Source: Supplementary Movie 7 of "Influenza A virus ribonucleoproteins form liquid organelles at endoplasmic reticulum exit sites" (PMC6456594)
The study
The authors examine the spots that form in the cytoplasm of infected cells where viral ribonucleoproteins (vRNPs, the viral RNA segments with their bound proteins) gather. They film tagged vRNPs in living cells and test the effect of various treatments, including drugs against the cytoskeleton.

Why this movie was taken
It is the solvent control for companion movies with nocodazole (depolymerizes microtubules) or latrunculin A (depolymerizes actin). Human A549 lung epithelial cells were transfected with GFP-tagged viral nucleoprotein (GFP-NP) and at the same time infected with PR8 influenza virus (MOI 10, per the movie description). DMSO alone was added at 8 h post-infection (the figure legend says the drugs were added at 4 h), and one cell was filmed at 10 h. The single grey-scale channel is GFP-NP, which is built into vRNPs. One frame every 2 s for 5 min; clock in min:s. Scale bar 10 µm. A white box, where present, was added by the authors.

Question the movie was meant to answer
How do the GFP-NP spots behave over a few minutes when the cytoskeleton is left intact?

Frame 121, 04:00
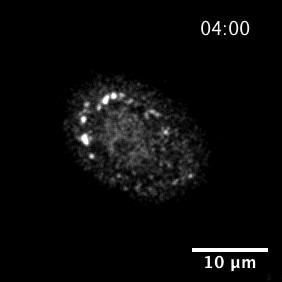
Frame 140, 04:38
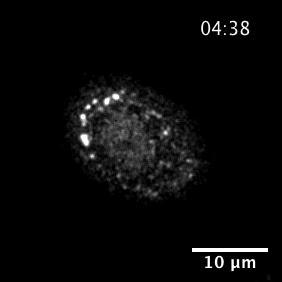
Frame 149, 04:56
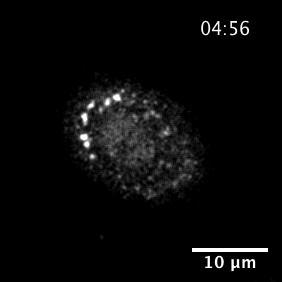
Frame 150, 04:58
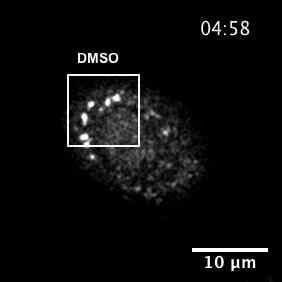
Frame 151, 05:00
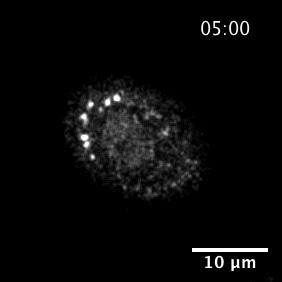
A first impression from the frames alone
A large vRNP accumulation pinches into two compact spots that stay apart. Seen in frames: an elongated body narrows at its middle by about 04:44 and gives two bright spots about 1 µm apart that persist to the end, still distinct at 05:00 without the box. It previously showed recurring lobes (02:56, 03:00, 03:38). Inference: either tension splits a deformable, liquid-like body, or the accumulation was always a pack of vesicle sub-clusters that never mixed. Condensates at rest tend to fuse rather than divide, so division implies applied force or separate cores.

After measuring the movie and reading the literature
Viral cluster splits in two, already published
In one flu-infected cell, one bright cluster of viral genome particles narrows in the middle and becomes two spots about one micrometre apart, and the authors already show this event, marked with arrows, in their own figure.

What cannot be tested comes first. This movie shows one plane, one channel and a display clipped to white over the body. It cannot show whether the body was one mixed liquid, whether two clusters overlapped in depth, or whether motors, microtubules or ER did the work.

What is seen, in 1 body of 1 cell: a bright accumulation of GFP-tagged viral nucleoprotein at the lower end of the arc is single until about 04:40, notches at 04:42, and from about 04:44 is two compact spots until the file ends. In 7 of 7 measured frames from 144 on there are two peaks 0.84-1.10 µm apart, the dip settling at 0.65-0.74 of the peak. A second detector finds the same body at the same moment at two thresholds. 'Stay apart' means about 14 s, and the valley never reaches background.

Several measurements went against my first reading. A two-centre fit seemed to show centres separating early, but simulated single elongated bodies give 0.38-0.75 µm, covering the early values. The fitted axis was not steady (88 to 62 to 74 degrees), elongation fluctuated, and the summed signal drifted earlier and is clipped. So neither a slow pull nor old sub-clusters is shown.

A similar event checked by eye occurs in 1 of 5 other movies: Movie 2, labelled Fission, whose parts later re-fuse. The drug comparison is weak. Candidate splits number 0-1 in nocodazole Movie 5 but 2-4 in nocodazole Movie 8, and 0-1 in latrunculin Movie 9. These are single cells and unchecked candidates; Movie 8 does not support an absence of fission in nocodazole, and I do not take it as refuting the paper.

The source paper already has this case. Fig. 2g prints the body single at 03'58 and double at 04'58, with diverging arrows beside it. The text reports frequent fission, greatly reduced by nocodazole and unchanged by latrunculin, and Fig. 10 draws it in the model. Later papers describe the same kind of event, and Rab11A and vRNP foci have been filmed splitting by light-sheet microscopy.

The likeliest account is ordinary fission of a deformable inclusion, about 65%; pre-existing sub-clusters about 20%, turning in depth about 12%, artefact about 3%. Its cause is untested here; ER contacts, known to mark division of other granules, are one option. The observation stands; the first reader's choice between tension and separate cores cannot be made from these pixels. Only the measured numbers are additional to what is in print.

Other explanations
1. Pre-existing sub-clusters that never mixed and moved apart: about 20%. For: EM shows vesicles within inclusions and FRAP recovery is variable and incomplete on average within about a minute. Against as evidence: my earlier support, the two-centre fit from frame 91, falls inside the range a single elongated body gives in simulation. Not excluded. 
2. Two clusters overlapping in depth and turning side by side: about 12%. For: one plane, and the apparent axis and elongation changed over time. Against: an elongated body narrows progressively over frames 141-144. Not excluded. 
3. Display artefact or focus change: about 3%. Against: clipping masks a valley rather than making one; frame 151 has no overlay; no repeated frames; the neighbour spot near y 156 stays visible. 
ER tubules as cutter: a possible cause within the main explanation, untested; described for P-bodies and stress granules and suggested for influenza inclusions.

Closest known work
Nearest: PMC6456594 (source, opened): the same event from the same movie, shown as fission. Left as new: only the numbers for this one body (valley 0.65-0.74, separation 0.84-1.10 µm). PMC10154025 (opened, passages): influenza inclusions fuse and divide, with labelled fission videos; same kind. PMC10607852 (opened, passages): fission with DMSO, not with nucleozin; same kind. PMC10695400 (opened, passages): fusion/fission of Rab11a inclusions on the ER; adds the ER. PMC6946661 (opened, passages): splitting and merging of Rab11A foci and PA-GFP vRNPs; differs in reporting that vRNP movement persists in nocodazole. PMC10088059 (opened, passages): ER contacts mark division of P-bodies and stress granules; other granules.

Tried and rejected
First automatic split finder missed the main event and the labelled Movie 2 fission; counts (3, 1, 0, 3, 7, 0) discarded. Second detector finds the main event, but it needs four earlier frames and so cannot score the Movie 2 fission that starts at frame 1-2; its other candidates are unchecked and some may be noise or passing spots, so its drug counts are weak. Bright-pixel correlation was not used. Claims of gradual separation of two centres along a stable axis from frame 91: withdrawn after the simulation and the axis figures. Mass conservation: not claimed. First crop was misplaced, corrected in a check.

